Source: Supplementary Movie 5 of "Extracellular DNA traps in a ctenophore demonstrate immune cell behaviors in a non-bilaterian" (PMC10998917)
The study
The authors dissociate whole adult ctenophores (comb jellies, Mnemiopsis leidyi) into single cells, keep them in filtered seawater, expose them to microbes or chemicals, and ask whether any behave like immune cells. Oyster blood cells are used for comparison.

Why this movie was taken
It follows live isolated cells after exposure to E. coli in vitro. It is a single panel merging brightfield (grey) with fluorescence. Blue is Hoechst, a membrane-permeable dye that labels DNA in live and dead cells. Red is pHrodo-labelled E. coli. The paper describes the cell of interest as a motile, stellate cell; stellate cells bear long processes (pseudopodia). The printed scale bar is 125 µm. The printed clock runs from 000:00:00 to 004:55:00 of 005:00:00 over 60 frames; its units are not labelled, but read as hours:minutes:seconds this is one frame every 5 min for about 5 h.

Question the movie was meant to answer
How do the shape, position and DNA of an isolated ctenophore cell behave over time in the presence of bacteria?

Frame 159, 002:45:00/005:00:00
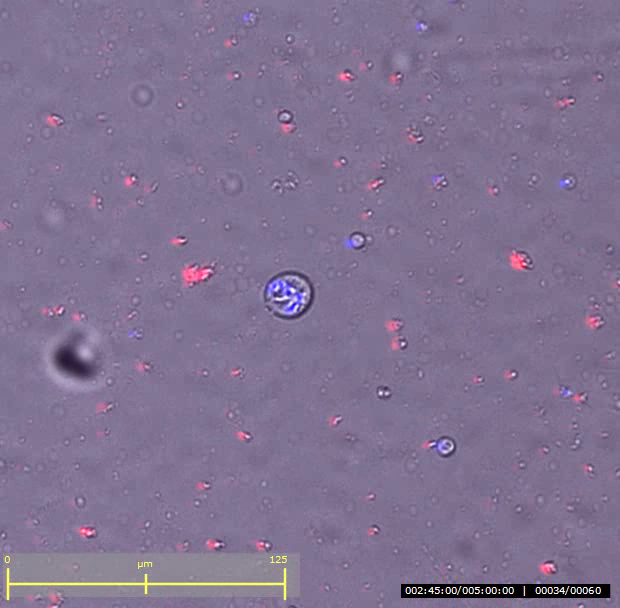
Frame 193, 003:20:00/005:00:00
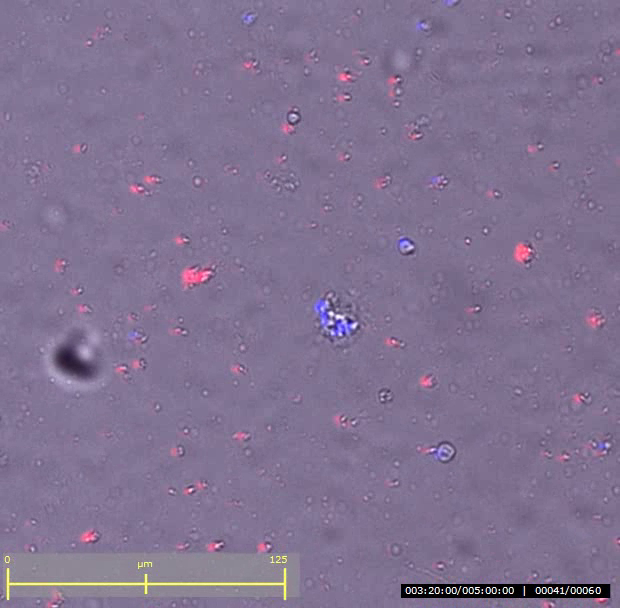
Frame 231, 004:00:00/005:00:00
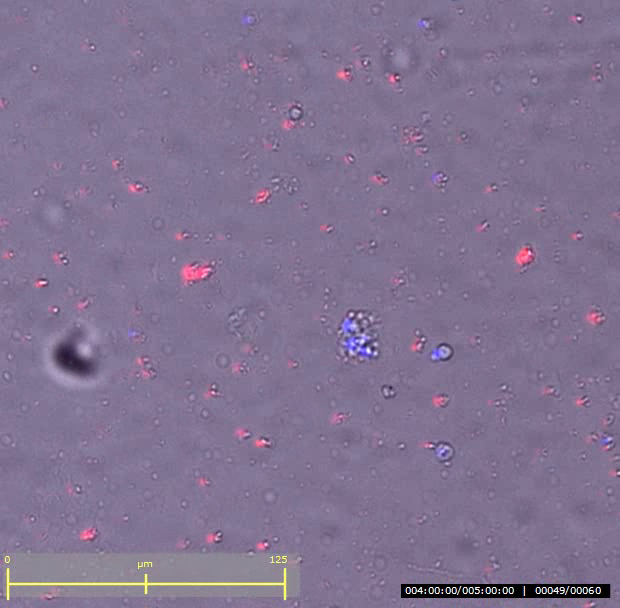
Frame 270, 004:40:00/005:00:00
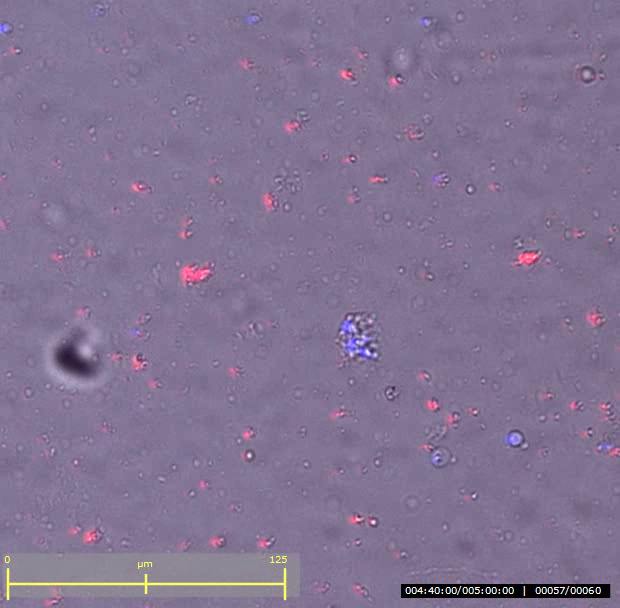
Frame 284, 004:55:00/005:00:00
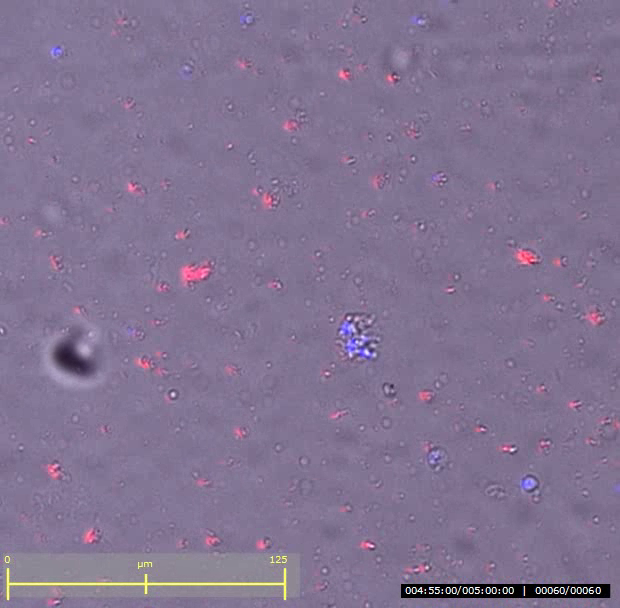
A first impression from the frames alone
The burst cell leaves a cohesive, cell-sized cluster of granules and clumped DNA that lasts at least 95 minutes. Frames: the sharp outline is lost between 3:15 and 3:20. A ragged cluster about 20-25 µm wide remains, close to the intact cell's size. Its separate granules and Hoechst-positive clumps barely rearrange from about 3:30 to 4:55. Known elsewhere: vertebrate neutrophil traps usually spread as decondensed strands or clouds, and simple lysis often scatters organelles. Inference: something still holds granules and DNA together, such as a gelled cytoplasm, sticky compact DNA, cytoskeleton or adhesion to the plate. A compact trap is possible, and so is an ordinary corpse. Loss of the outline without dispersal fits neither textbook picture well.

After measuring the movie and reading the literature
Burst comb-jelly cell leaves compact, anchored remains
In the one comb-jelly cell filmed bursting near bacteria, the granules and dye-stained DNA did not visibly spread into a net but stayed as a cell-sized heap that hardly rearranged for about an hour and a half, as an ordinary dead-cell remnant could also do.

The tests that would decide this cannot be run on the movie: there is no impermeant DNA dye, DNase, flow, membrane marker or bacteria-free time-lapse, and only one cell bursts (1 of 1; 0 of 5 other movies show a burst). What follows describes that cell.

The movie is offered as a live view of a ctenophore immune-like cell casting out its DNA. The first reader noticed that the end state looks compact. I confirm the observation and only part of the reading.

The cell rounds up, turns, and loses its smooth rim between 3:15 and 3:20. The remnant is about 24-26 um across, like the intact sphere. The Hoechst-stained region shows one brief widening at the burst (radius of gyration 6.7 um) but no lasting growth: 5.4-6.2 um before, 5.8-6.1 um after. The remnant shifts about 34 um over two intervals, which I cannot explain, then stays within a pixel or two. From 3:25, successive brightfield frames correlate at 0.79-0.94, against 0.37-0.71 in the intact turning cell. An hour later values of 0.55-0.79 still exceed the typical random patch.

Two corrections matter. The blue was patchy from the first frame, partly because granules cover it, so clumped DNA is not an outcome of the burst. And Hoechst falls by 15-30%, depending on the baseline, more than in small neighbours. Some DNA may have escaped; a thin halo would be lost in compression noise. No lasting gathering of bacteria is seen near the remnant, a weak test with faint traces at a lower threshold.

The simplest explanation is lytic death leaving an adherent corpse. One granule cluster without Hoechst persists in the same field, and two clusters persist in Movie 1 without bacteria. Their origins are unknown and they correlate less well than the remnant, so they suggest, without proving, that DNA need not be the glue. Mammalian pyroptotic corpses retain nucleus and organelles, and eosinophils can lyse without spilling chromatin. The claim that cohesion fits no textbook picture is too strong. It does differ from neutrophil trap release driven by chromatin swelling.

The source paper prints this remnant in Fig. 1G as extruded nuclear contents; I found no measurement of spread. Its filamentous, histone-positive and bacteria-laden traps come from other cells, and this finding does not challenge them. It says only that this movie does not by itself show a trap forming. Fig. 1G's 240-min intact cell also disagrees with the movie clock. Live Sytox plus DNase in many cells would decide it.

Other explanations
1) Compact or incomplete extracellular trap, chromatin released locally and sticking the granules together: about 22%. For: traps are shown in this preparation, and some diffuse Hoechst patches are only a little larger than a cell; Hoechst fell at rupture. Against: no lasting expansion, halo, filaments or held bacteria; patchiness predates the burst. 2) Full trap of thin filaments invisible in this merge: about 12%. For: 0.45 um pixels, compression, brightfield overlay and clipping could hide threads. Against: no bacteria arrested around the remnant (weak test). 3) Membrane still present, as a blebbed apoptotic body or flattened live cell: about 5%. For: no impermeant dye; a flat granular cell without Hoechst in the same field is alive and moving. Against: abrupt rim loss, then about 90 min without processes or much rearrangement. 4) Focus or splice artefact: about 1% as the main cause; neighbours and dust stay continuous, though focus may contribute to the intensity drop. Light or dye toxicity as trigger of death is untested and compatible with the corpse reading.

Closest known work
Nearest: PMC10611922 (opened): pyroptotic cells release soluble protein of any size but retain nucleus (H2B), mitochondria and lysosomes for the 3 h followed. Same: lytic death with organelles and nucleus staying put. Differs: mammalian cells, plasma membrane architecture said to be retained; here the smooth rim vanishes and the pathway is unknown. PMC12022494 (opened): eosinophil cytolysis without ETosis, focal membrane loss, free granules, chromatin not spilled; static human tissue EM. PMC6138659 (opened): neutrophil NETosis, chromatin swells to the membrane, cell rounds and ruptures, NET released; here the Hoechst extent does not grow. PMC10998917 (source, opened): web-like traps in the same preparation, unlike this cell. Found, not opened: PMC9301467, PMC6294780. Left as new: only a live description, in one ctenophore cell, of a remnant that stays compact; no new mechanism.

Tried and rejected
Tracking and size segmentation: before about 2:35 the mask also takes in processes or the red clump, so only later diameters are used. Blue halo: none found, sensitivity near codec noise. Bacterial capture: none lasting, but about 5% of field positions are equally empty, so the test is weak and depends on threshold. Bleaching as sole cause of the Hoechst step: neighbours show no comparable step; focus not excluded. Neighbouring small cells as death controls: crops were off target and uninformative. Hoechst-negative granule cluster as a stability control: it persists by eye but its correlation is often low (0.22-0.80), so it supports persistence, not equal stability. 'Clumping caused by rupture': rejected, patches present from frame 1. 'DNA must be the glue': not supported, not excluded.

